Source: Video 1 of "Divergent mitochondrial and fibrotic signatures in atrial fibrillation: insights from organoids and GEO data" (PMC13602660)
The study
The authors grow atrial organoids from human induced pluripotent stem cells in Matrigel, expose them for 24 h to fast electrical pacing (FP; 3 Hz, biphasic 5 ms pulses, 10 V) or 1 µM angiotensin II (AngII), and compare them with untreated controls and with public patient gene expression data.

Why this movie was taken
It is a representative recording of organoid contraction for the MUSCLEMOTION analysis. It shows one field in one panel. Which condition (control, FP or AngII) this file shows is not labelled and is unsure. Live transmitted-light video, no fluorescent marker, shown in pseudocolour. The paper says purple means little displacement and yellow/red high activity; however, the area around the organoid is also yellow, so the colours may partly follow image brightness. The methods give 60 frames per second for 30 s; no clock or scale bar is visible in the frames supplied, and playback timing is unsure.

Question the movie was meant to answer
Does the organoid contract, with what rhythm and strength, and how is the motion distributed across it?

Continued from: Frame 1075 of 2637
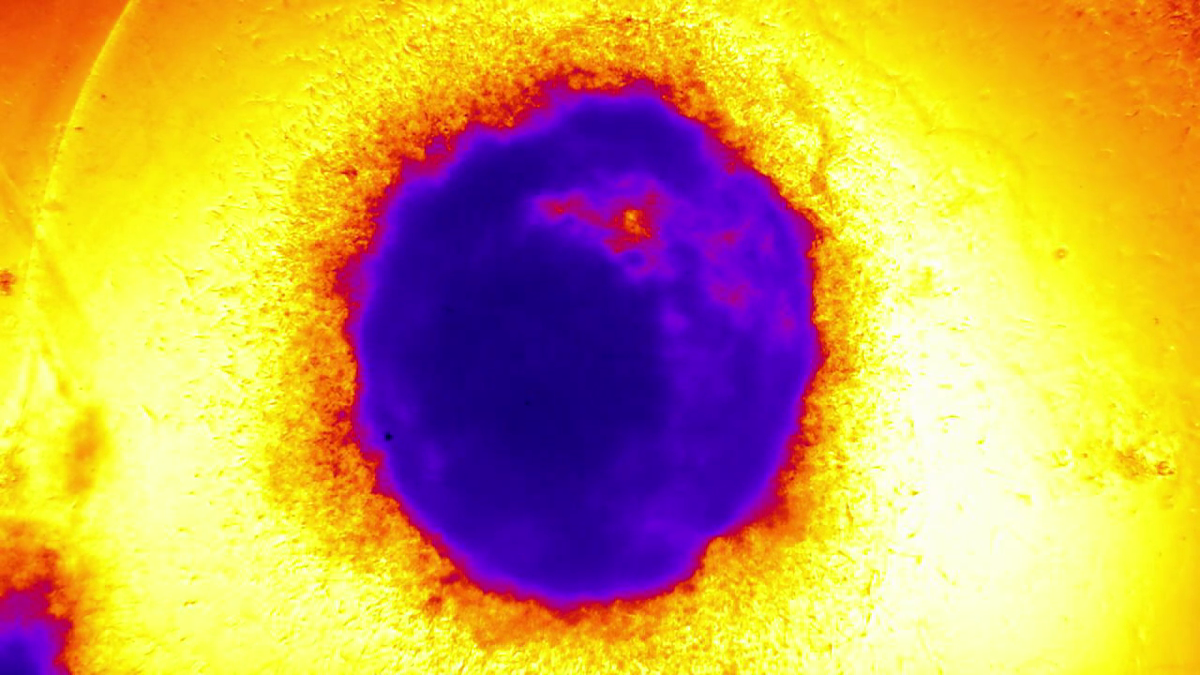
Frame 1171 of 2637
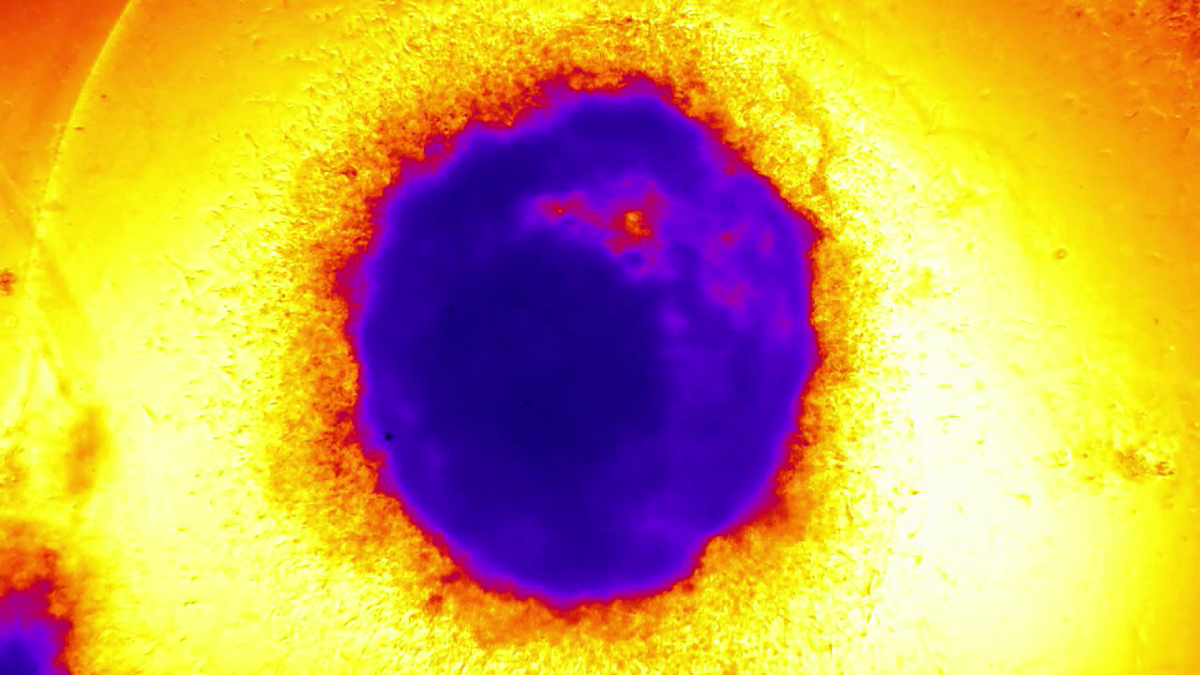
The organoid's far shoulder completes its fifth fast beat and then the large zones fall quiet. It peaks near frame 1086 and relaxes by about 1106, letting the outward flank and lower border recoil. The near shoulder and roof finish relaxing over the same period. By about frame 1130 the flank, base, shoulders and roof are all at rest, and they stay so to 1171.

The inward flank seen here is its resting position: it sits further in than this during its own beats and further out only when the far shoulder displaces it. The intervals of the fast run have lengthened steadily, from 85 to 90, 95 and now 110 frames, which suits an automatic or triggered focus winding down, perhaps as accumulated sodium and calcium are pumped out and the membrane hyperpolarises. That is a guess, as no voltage or calcium is recorded. The second dense body beats near frame 1106, still close to 160 frames after its last beat, so the organoid's pause is not a pause in the whole dish.

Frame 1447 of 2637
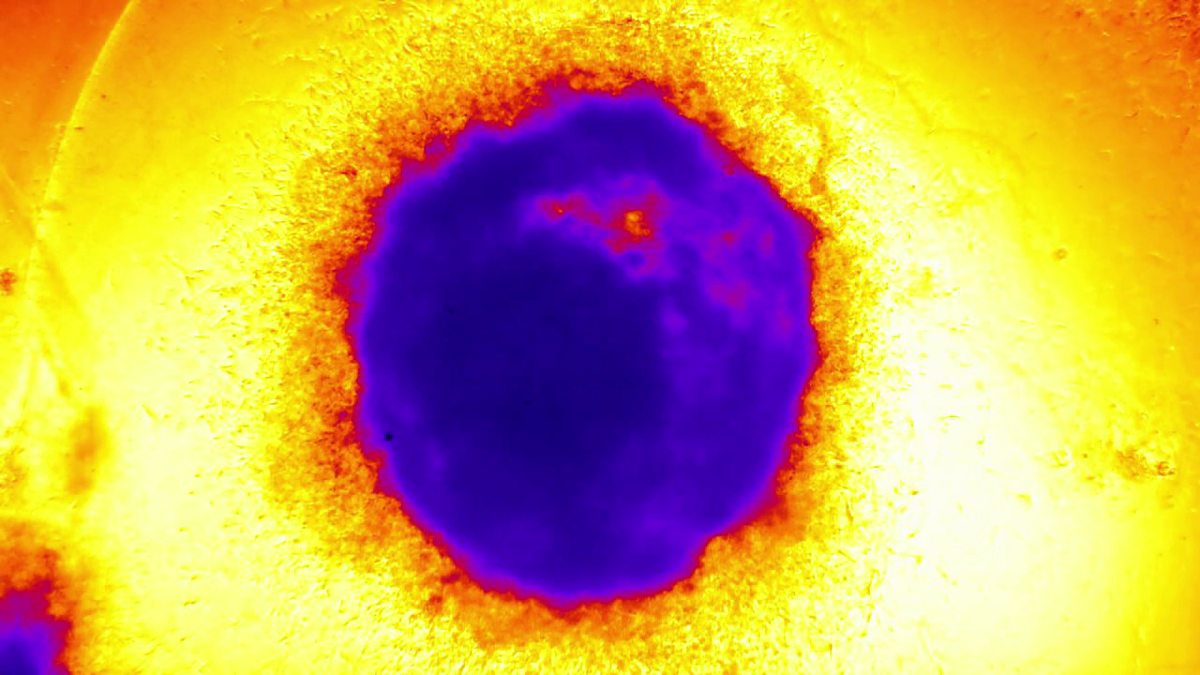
The organoid keeps beating in several places while the far shoulder falls silent. The base contracts near frame 1211 and the flank about 20 frames later; the flank beats again near 1391, almost together with the near shoulder at 1396, and the roof is at the peak of its own contraction at about 1441. The base corner moves in near frames 1191, 1256, 1336 and 1421, a slower rhythm than the 55 or so frames between its early beats.

With no far-shoulder beat, the flank and lower border no longer bulge outward, which supports reading those bulges as passive. The far shoulder's silence after a fast run could reflect overdrive suppression, in which sodium loaded during rapid firing drives the sodium pump and hyperpolarises the cells. It could equally be exit of impulses into that zone failing, since contraction does not report excitation. The flank holds its pace of roughly 160 to 200 frames regardless, so it is not driven by the far shoulder. The second dense body beats near frames 1256 and 1436.

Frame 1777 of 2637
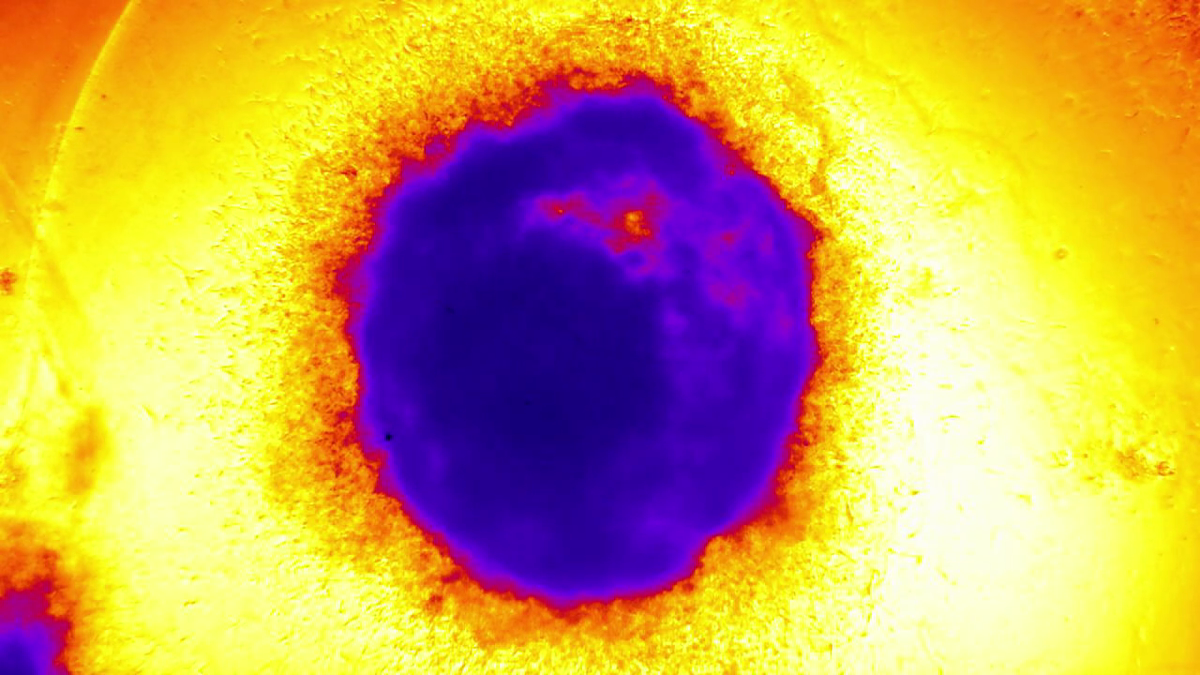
The organoid goes on beating out of step, still without the far shoulder. The roof relaxes by about frame 1461. After a rest, the flank contracts near frame 1571 and the base near 1591, and the dense side wall then shortens modestly near 1611, with the opposite flank pushed slightly outward. The flank beats again near 1741 and the near shoulder follows about 20 frames later; it is relaxing at the end.

The near shoulder has so far fired only within about 55 frames after a flank beat, yet many flank beats, such as the one at 1571, get no response. That pattern suits an intermittent link in which the flank sometimes excites, or by stretching it helps trigger, its neighbour. The base corner slows further, to 90 to 100 frames between beats. It may be a pacemaking patch whose diastolic depolarisation is weakening, though cooling or light exposure could also slow it. The second dense body beats near frames 1596 and 1766, with intervals close to its earlier 160, so a general slowing of the dish is less likely. The far shoulder has been silent for some 670 frames, about 11 s at 60 frames per second.

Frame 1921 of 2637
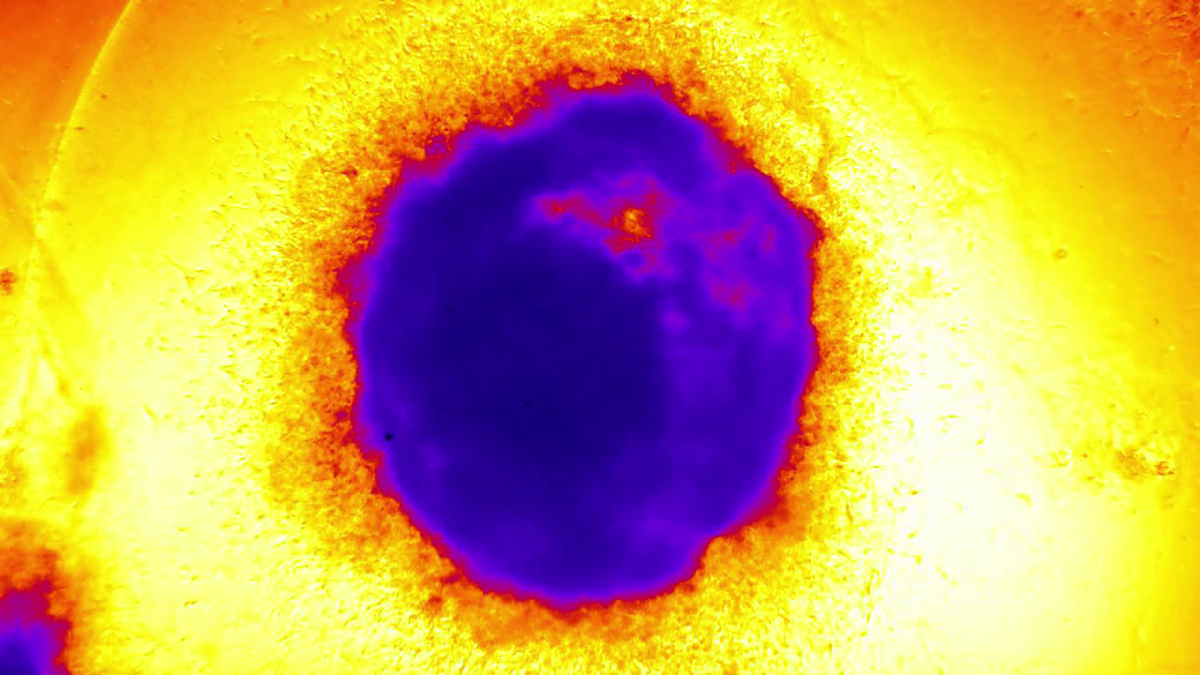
The organoid's far shoulder fires again after a long silence. The near shoulder first finishes relaxing, and the roof contracts near frame 1811, about 50 frames after the near shoulder's peak, and relaxes by about 1831. The large zones then rest. From about frame 1896 the far shoulder shortens, peaking near 1916, and the flank, dense side wall and lower border bulge outward. At 1921 the flank is still displaced although its own beat has just begun. The second dense body happens to be contracting at the same moment.

The far shoulder had been silent for about 830 frames between beats, nearly 14 s at 60 frames per second, yet this contraction is as large as those in the fast run. Its muscle therefore remained able to shorten, and the pause probably lay in impulse formation or in impulses failing to reach it. The base corner has slowed again, to about 105 frames between beats. The roof once more follows the near shoulder after a delay of half a second or more, which keeps slow conduction along this wall plausible.

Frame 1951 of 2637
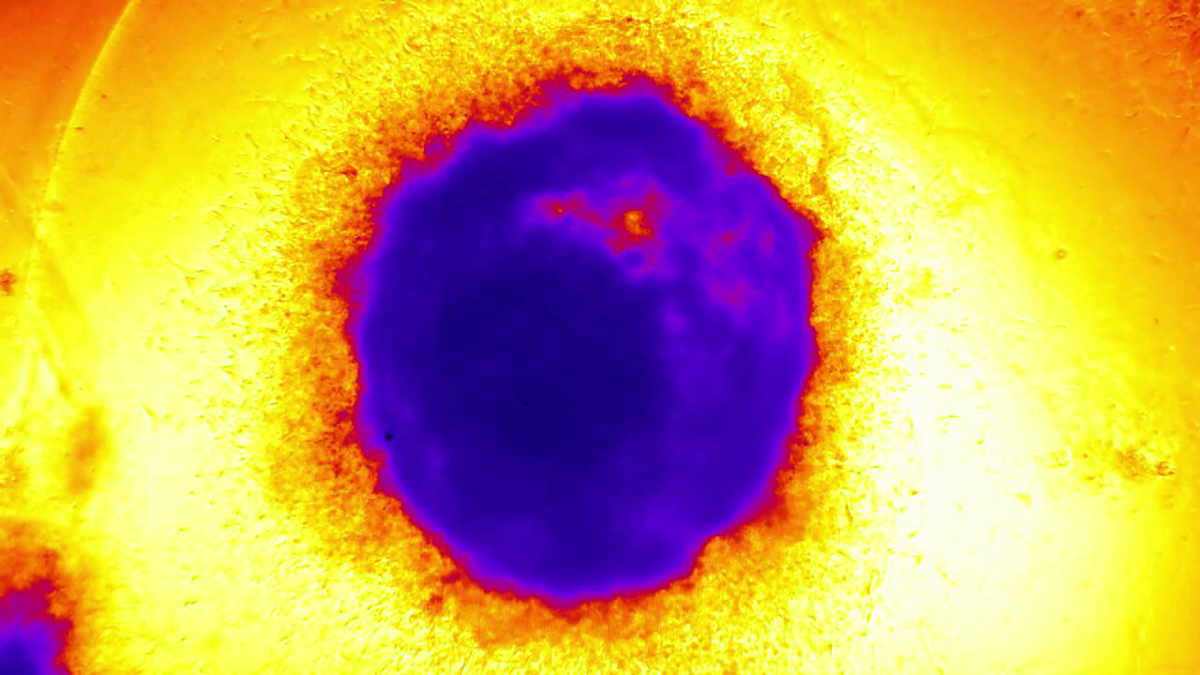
The organoid's far shoulder relaxes while the flank contracts. The far shoulder returns to rest by about frame 1941, and the tissue at the narrow end of the translucent patch regains its resting pattern as the pull on it ends. The flank first recoils from its bulged position and then carries on inward under its own shortening, peaking near frame 1941. At 1951 it is relaxing, and the base is just starting to shorten. The second dense body also relaxes.

The flank's inward movement here thus joins passive recoil to an active beat, and its net displacement is smaller than usual because the far shoulder is still pushing outward at the start. The two zones contract about 25 frames apart this time, but their lag has varied widely, so this looks like coincidence of two pacemakers more than one driving the other. The far shoulder relaxes over about 25 frames, 0.4 s at 60 frames per second, which is slow for atrial-like muscle and fits slow calcium clearance, or slowed playback.

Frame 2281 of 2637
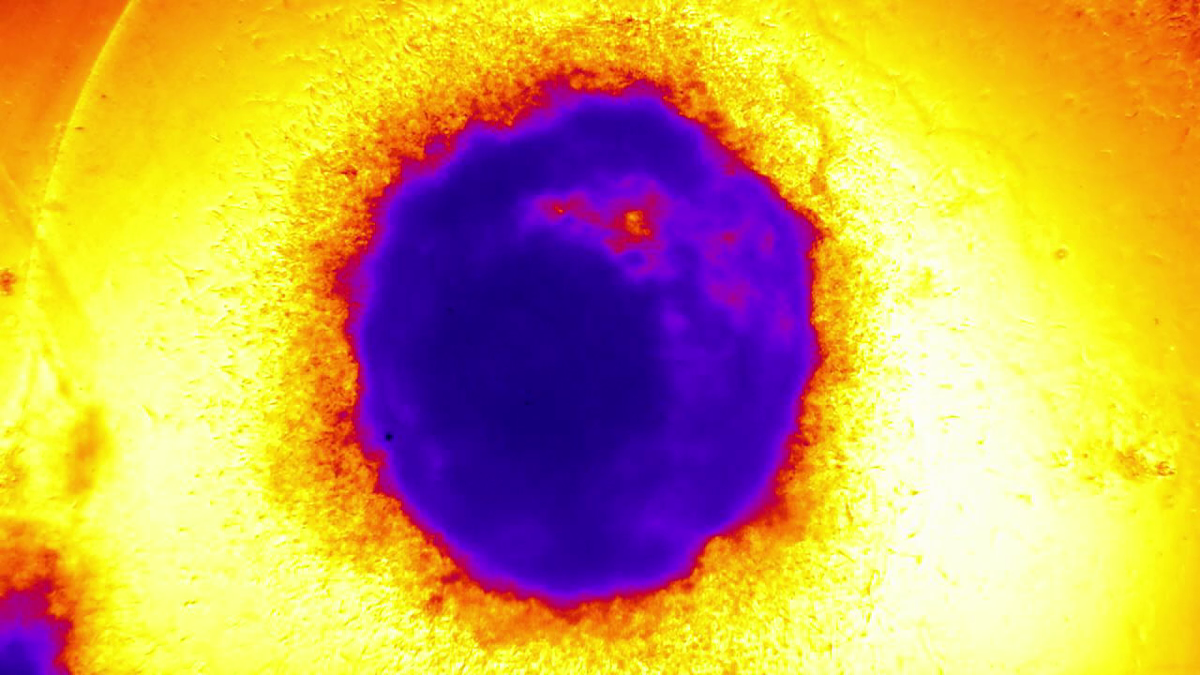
The organoid's zones beat sparsely and in changing order. The flank relaxes by about frame 1961 and the base contracts near 1971; the near shoulder follows the flank's last peak by some 55 frames, near 1996, but the roof does not respond. The flank beats alone near 2126. The base beats again near 2261, and the roof is close to the peak of its own contraction at 2281. The far shoulder stays silent.

The wall from flank to near shoulder to roof behaves like a chain with weak links: sometimes each member fires in turn after a long delay, sometimes the chain stops after one or two. Here the roof also fires with no near-shoulder beat just before it, so it can probably generate its own impulse. The base corner has nearly stopped, moving in near frames 2001 and 2211, compared with every 55 frames or so at the start. That zone's automaticity is probably fading, or its twitches have become too small to see. The second dense body keeps its own rhythm, near frames 2091 and 2251, so the irregularity belongs to this organoid.

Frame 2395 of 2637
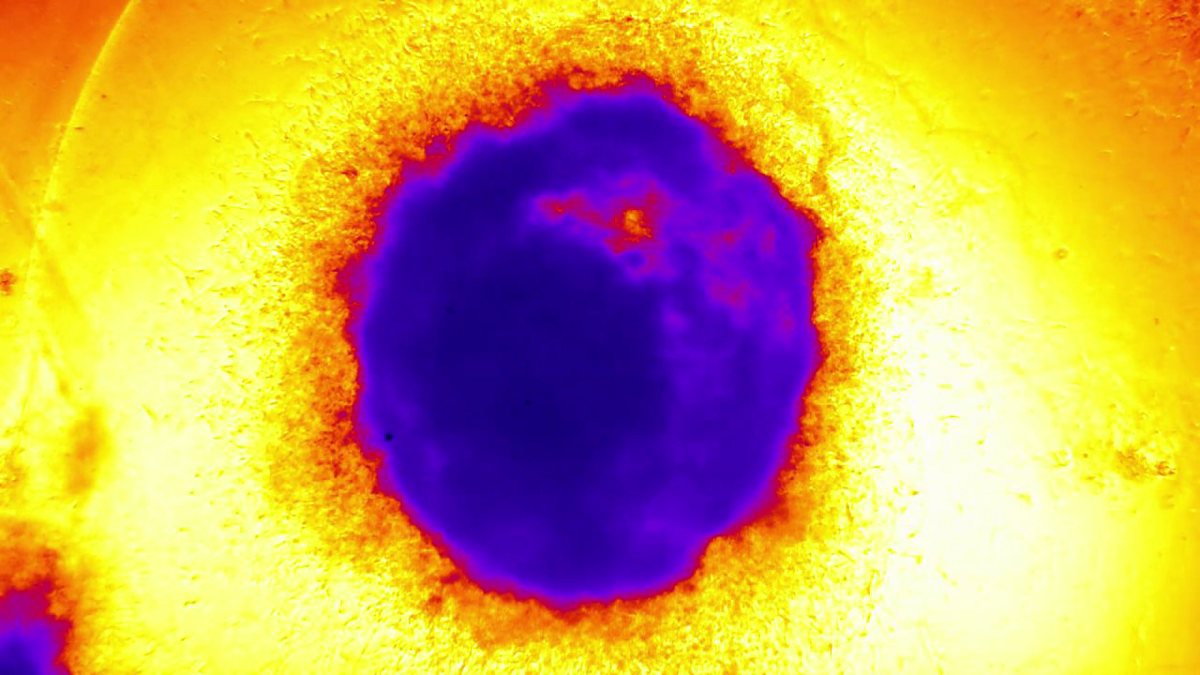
The organoid contracts zone by zone and the far shoulder then starts again. The roof peaks near frame 2286 and relaxes by about 2311. The flank contracts near frame 2301 and the near shoulder about 30 frames later. The dense side wall shortens modestly from about 2361, peaking near 2381, with the opposite flank pushed slightly outward. From about 2386 the far shoulder shortens and is rising at 2395, so the outward flank at the end combines two passive pushes.

The roof fires before the near shoulder this time, the reverse of the usual order, so it is not simply driven from below. The dense side wall contracts about 30 frames before the far shoulder, whereas during the fast run its faint movements came after. Neighbouring patches along the dense wall may therefore excite each other in either direction, or may only beat close together by chance. About 490 frames have passed since the far shoulder's last beat, so its rhythm now combines a fast run with long, unequal pauses.

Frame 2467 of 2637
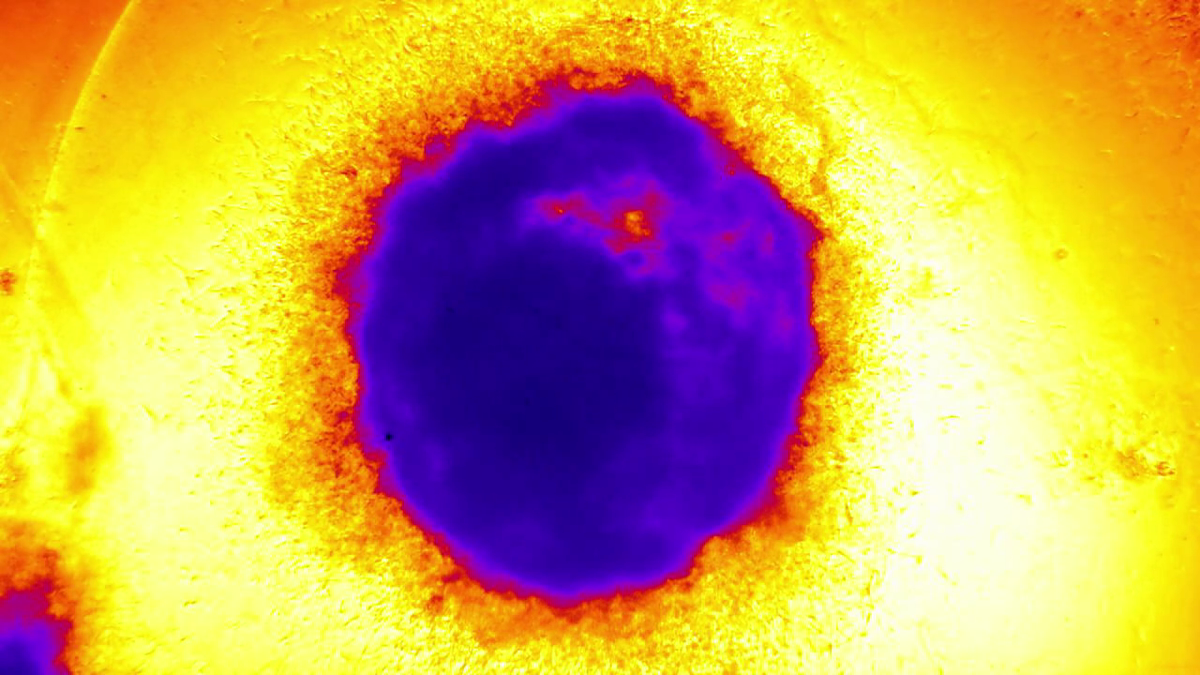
The organoid's far shoulder beats once and the base follows. The far shoulder peaks near frame 2411 and relaxes by about 2436; the flank and lower border, bulged outward while it shortened, recoil inward, and the narrow end of the translucent patch returns to its resting pattern. From about frame 2451 the base shortens and is near its peak at 2467, drawing its border and the adjoining fringe inward. The second dense body contracts near frame 2416.

The whole far-shoulder beat takes about 50 frames, similar to its earlier beats, so the long pause before it did not change the speed of shortening and relaxation in any obvious way. That would suit preserved cross-bridges and calcium stores, with the fault lying in how often the zone is excited. The fringe moves with the base wall, so it is mechanically attached and probably adds load. The flank, near shoulder and roof make no contraction of their own here, so the two active zones beat without recruiting them.

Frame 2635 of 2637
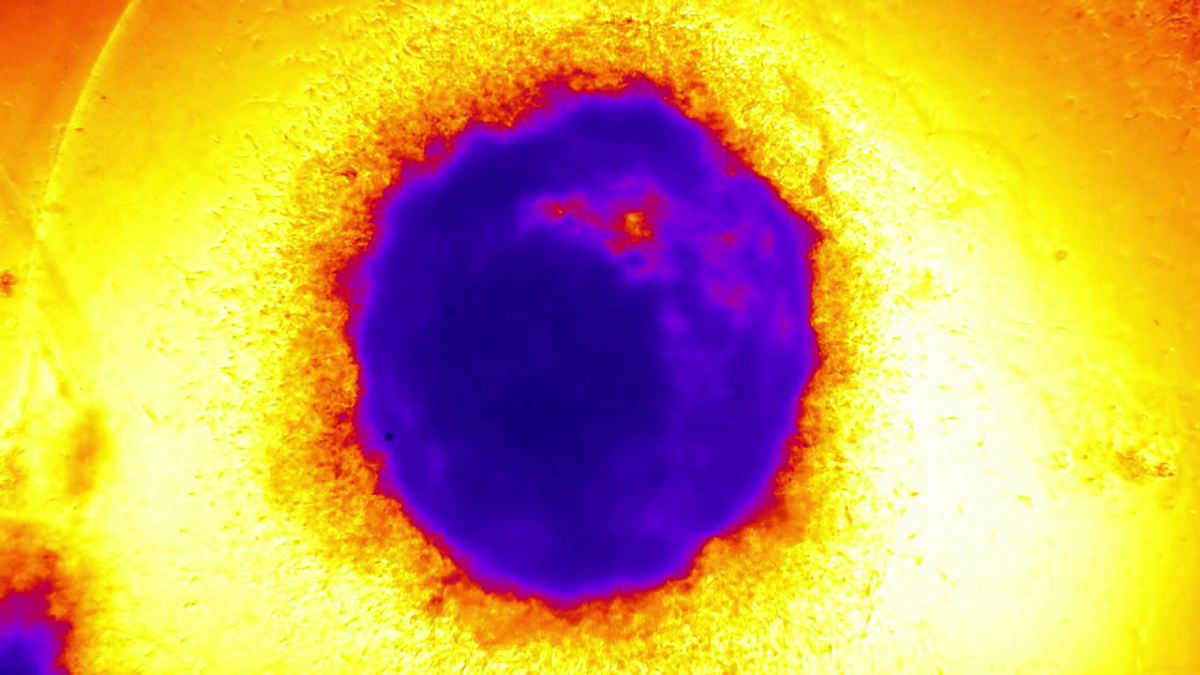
The organoid ends the recording while beating. The base peaks near frame 2476 and relaxes; the flank contracts near 2516, the near shoulder about 55 frames later and the roof near 2601, a slow procession up the translucent side. From about 2621 the base shortens again and is near its peak at 2635, after its shortest interval, about 160 frames. The second dense body beats near 2586.

Across the movie the flank beats 15 times, the base and far shoulder 10 each, the near shoulder 9 and the roof 8, with no synchronous contraction of the whole wall. The flank is fairly regular, the base less so, and the far shoulder very irregular, with a run of five beats and then long pauses. Each of the nine near-shoulder beats follows a flank beat by 5 to 55 frames, far more often than chance would give, so these two are probably weakly coupled; the other zones look largely independent. This is asynchronous, multifocal contraction. Poor gap-junction coupling, non-muscle tissue between the patches or several pacemakers could cause it, but the movie cannot separate these, show the electrical events or identify the treatment.

